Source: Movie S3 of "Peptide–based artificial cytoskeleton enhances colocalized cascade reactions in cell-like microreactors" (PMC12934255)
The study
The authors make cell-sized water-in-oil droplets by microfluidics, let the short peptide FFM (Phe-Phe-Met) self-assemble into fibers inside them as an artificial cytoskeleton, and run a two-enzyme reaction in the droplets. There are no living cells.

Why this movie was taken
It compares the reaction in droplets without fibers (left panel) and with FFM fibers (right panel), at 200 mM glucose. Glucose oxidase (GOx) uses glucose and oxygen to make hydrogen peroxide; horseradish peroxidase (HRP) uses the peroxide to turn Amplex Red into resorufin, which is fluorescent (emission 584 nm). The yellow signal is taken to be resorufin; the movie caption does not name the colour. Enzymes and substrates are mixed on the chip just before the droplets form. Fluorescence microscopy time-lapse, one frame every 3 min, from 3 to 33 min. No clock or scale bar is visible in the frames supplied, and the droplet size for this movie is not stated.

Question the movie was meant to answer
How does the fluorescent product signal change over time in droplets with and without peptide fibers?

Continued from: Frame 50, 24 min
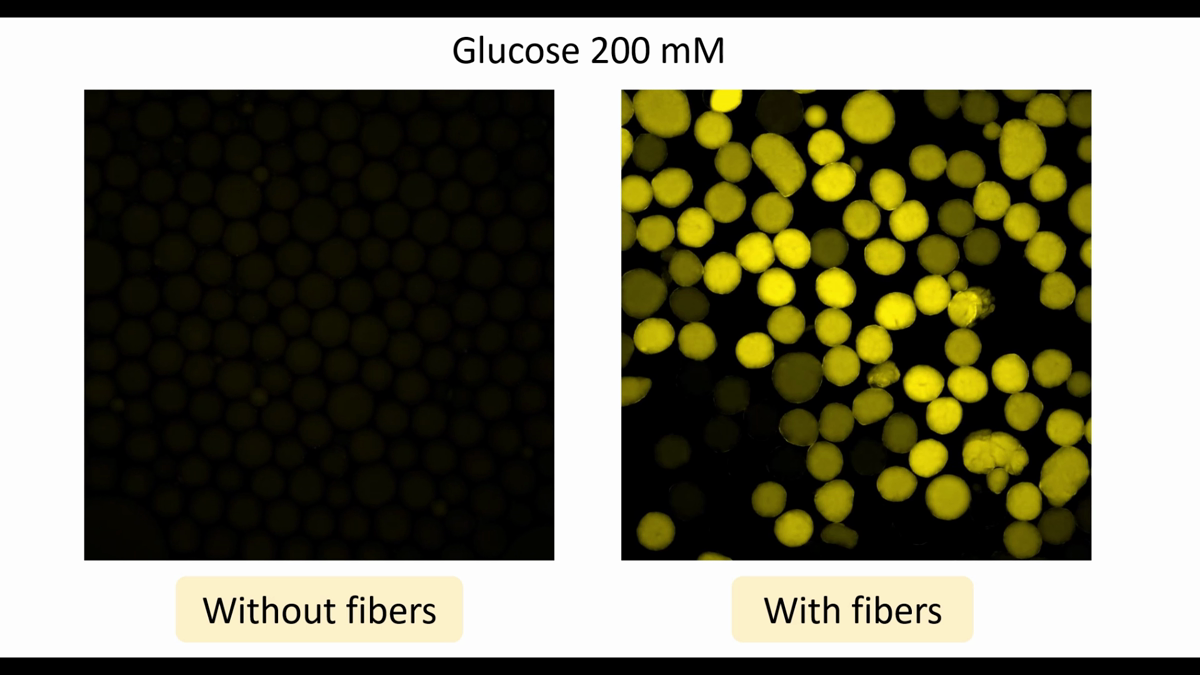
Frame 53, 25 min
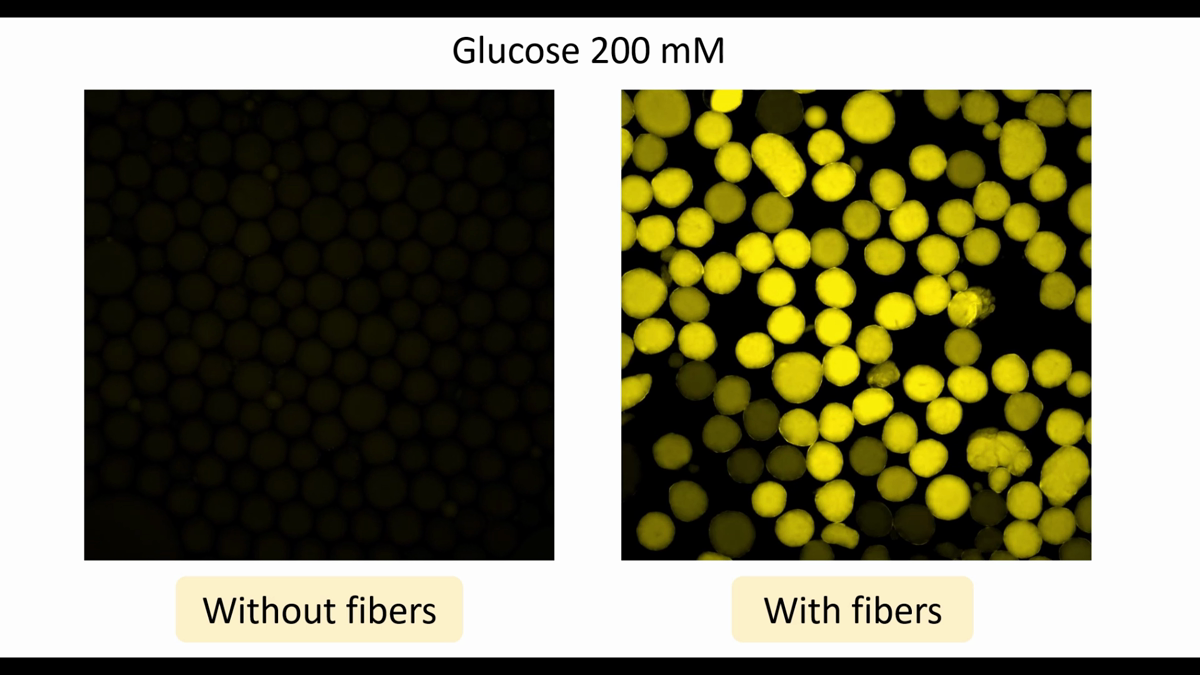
Fiber-containing droplets are still starting resorufin production, and those already rising are nearing full signal: the large dim central droplet and several moderate ones beside it become strongly fluorescent in one step, while nearly dark droplets in the lower-left area become dim to moderate. Another faint set appears along the lower edge.

The order within that area complicates a simple gradient. A separate droplet farther out is now brighter than two that sit beside strongly lit ones, so individual lags, probably set by enzyme or fiber loading, also matter. Peroxide crossing the oil could still shift those lags.

Droplets with similar signal at 24 min also diverge: some rise almost to the maximum, while a few upper ones and the lobed body dim slightly. Intermediate brightness can therefore mean synthesis or decline. The decliners in the upper group continue to lose their corners and now look nearly circular, so dimming and rounding go together in the oldest reactors. Over-oxidation, leakage or bleaching all remain possible for the loss.

The fiber-free droplets shift together and keep creeping upward, but by so little that the contrast still widens.

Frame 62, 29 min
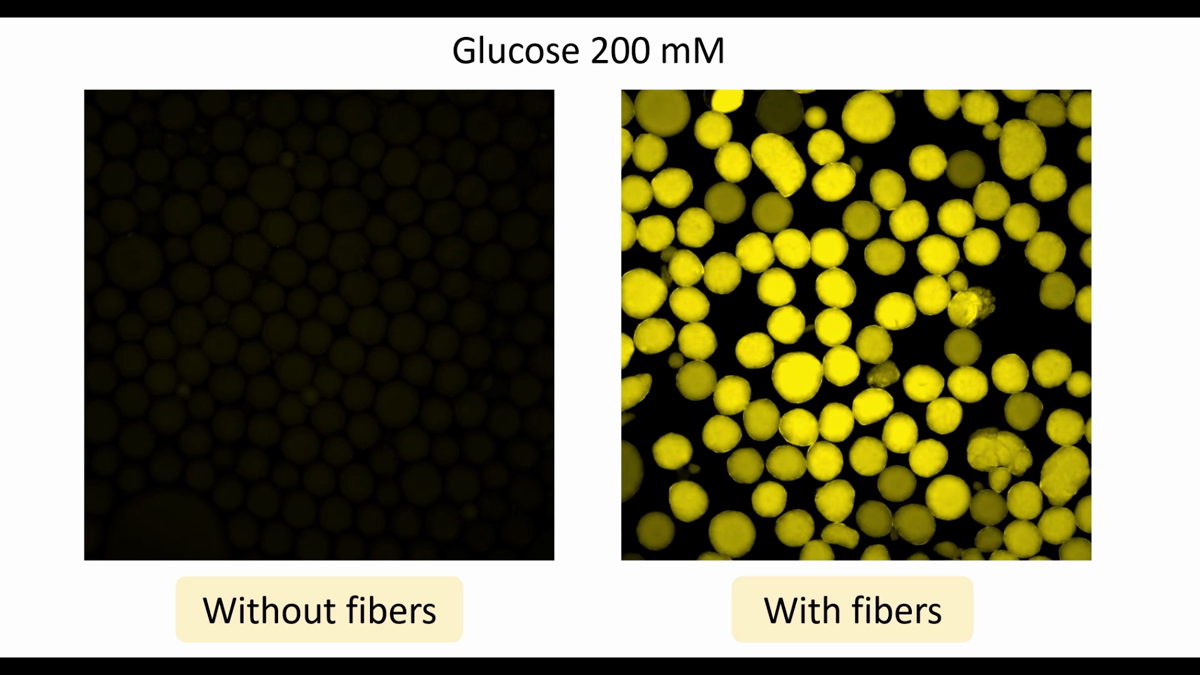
The last large group of lagging fiber-containing reactors is now filling with resorufin, leaving hardly any dark droplets. In one exposure step, the dim lower-left cohort becomes moderately to strongly fluorescent and a nearly dark touching pair near the lower edge reaches moderate signal. The big central droplet, which still had room to rise at 25 min, joins the brightest, close to the display limit. The dim droplet at the upper edge is still low beside bright neighbors, but it is climbing steadily, which points to weak activity of its own rather than a missing trigger.

Decline is no longer rare: about a quarter of the droplets now lose signal while others gain, including one in the lower-left corner and one beside the large bright lower droplet. The loss is graded by age, near 10% in this step for the first-lit droplets, 3 to 7% for those that followed and almost nothing for later ones. Time since filling therefore sets the fall. Progressive over-oxidation by HRP and peroxide fits, but leakage would too, and so would bleaching everywhere that is masked where synthesis continues. The oldest decliners are now almost circular.

The fiber-free droplets keep drifting and brightening very slightly, and a much larger one moving in is no brighter.

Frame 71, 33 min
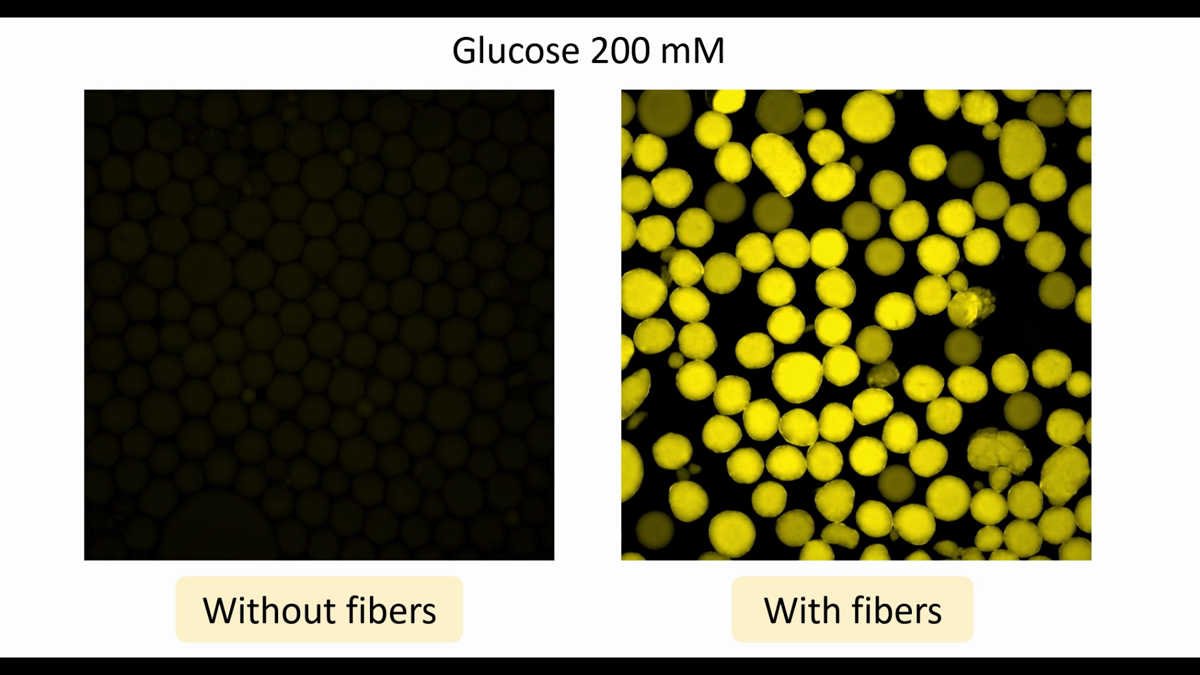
The fiber-containing population ends the movie split between late fillers and decliners. Over the last two exposure steps the touching pair near the lower edge, the large droplet at the left edge and several moderate ones come to nearly match the brightest. The lagging droplet at the upper edge continues its slow, steady climb but stays dim, so its delay reflects weak activity as well as a long lag, not complete failure.

Meanwhile the droplets that filled first keep fading, the oldest by more than a tenth per exposure, down to about half of their peak. The decliners are smoother and rounder than the bright, often angular droplets with speckled rims, and this is an acquired trait: the same droplets were angular while bright, and another has just lost a sharp corner. Width has hardly changed, so they relax rather than shrink. Probably the internal network that held their shape gives way. In a related diphenylalanine gel, peroxide turned a thioether into a more hydrophilic sulfoxide and the fibers dissolved (PMC10336921); the methionine of FFM could behave alike. Fiber loss might then let resorufin fade or leak, or both changes may simply follow prolonged peroxide exposure.

Fiber-free droplets are still gaining faintly and remain round and dim. Fibers thus accompany far greater signal, though this comparison cannot separate faster catalysis from product retention or brightening by peptide.

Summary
Each droplet is a sealed two-enzyme reactor: GOx makes peroxide from glucose and oxygen, and HRP uses it to turn Amplex Red into resorufin. In the fiber-containing population, single droplets start at very different times, fill in about 6 to 7 min, then fade. At 3 min about ten hold visible resorufin while the rest are undetectable. By 17 min a faint new cohort has appeared, by 21 to 24 min much of the field is lit, and by 33 min nearly every visible droplet has filled or passed its peak.

The dimmest droplets at the end are mainly those lit at 3 min, down to about half of their peak. As they fade they also change from angular to round at nearly constant width. The slow droplet at the upper edge is an exception, dim because it is still rising.

The fiber-free droplets become faintly visible by about 8 min and then brighten slowly and together. Their faint signal roughly doubles by 33 min, though closer packing and haze between droplets add to it. The movie holds each exposure for several frames, so times are good to about 3 min.

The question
With fibers, the product signal rises strongly over 33 min because more droplets join in, although the earliest lose signal. Without fibers, it creeps up but stays roughly a tenth or less of the filled droplets' level. The movie answers clearly for visible signal: 3 min shows the early contrast, 17, 21 and 24 min the spread, and 33 min the near-complete filling together with early decliners. The authors' 83.3 mM run repeats the staggered filling and the early fading.

It answers only partly why. Fibers do not simply speed every reactor from the start: before switching on, fiber-containing droplets are darker than fiber-free ones, provided both panels share settings. Signal is a balance of synthesis and loss, so peptide could speed catalysis, slow product loss or brighten resorufin. Fiber-free reactors might also leak product or over-oxidize it. Loading, oxygen supply and mixing-to-imaging time are not shown to match.

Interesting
First-lit droplets fade first, and the loss per exposure grows with time since filling. This suggests an intrinsic rise and fall, perhaps over-oxidation by HRP and peroxide; bleaching or leakage after synthesis ends also fits. I am confident in the order, unsure of the cause. Add catalase after filling, vary illumination and measure dye in the oil.

Similar neighbors start many minutes apart, then fill quickly. Size does not predict the lag. Nearby droplets tend to start together, but mostly along a broad gradient, and contact with a lit droplet helps clearly only in the early steps. The lag could reflect enzyme loading, fiber assembly or peroxide scavenging; FFM's methionine can in principle consume peroxide, which would also explain the darkness before onset. The stagger is clear, the scavenging idea speculative. Label the enzymes and fibers, add peroxide directly, and replace methionine with norleucine after checking assembly.

Fiber-containing droplets are often angular or elongated and keep their places, while fiber-free ones drift. The oldest fiber-containing droplets lose their corners as they fade, which argues that the angular shape depends on something the reaction eventually weakens. Peroxide dissolved a related thioether-bearing diphenylalanine gel by sulfoxidation (PMC10336921), so fiber oxidation is a good candidate, though surface changes could also round a droplet. I am confident of the rounding, less of the cause. Image stained fibers during the reaction, and test whether catalase keeps droplets angular.

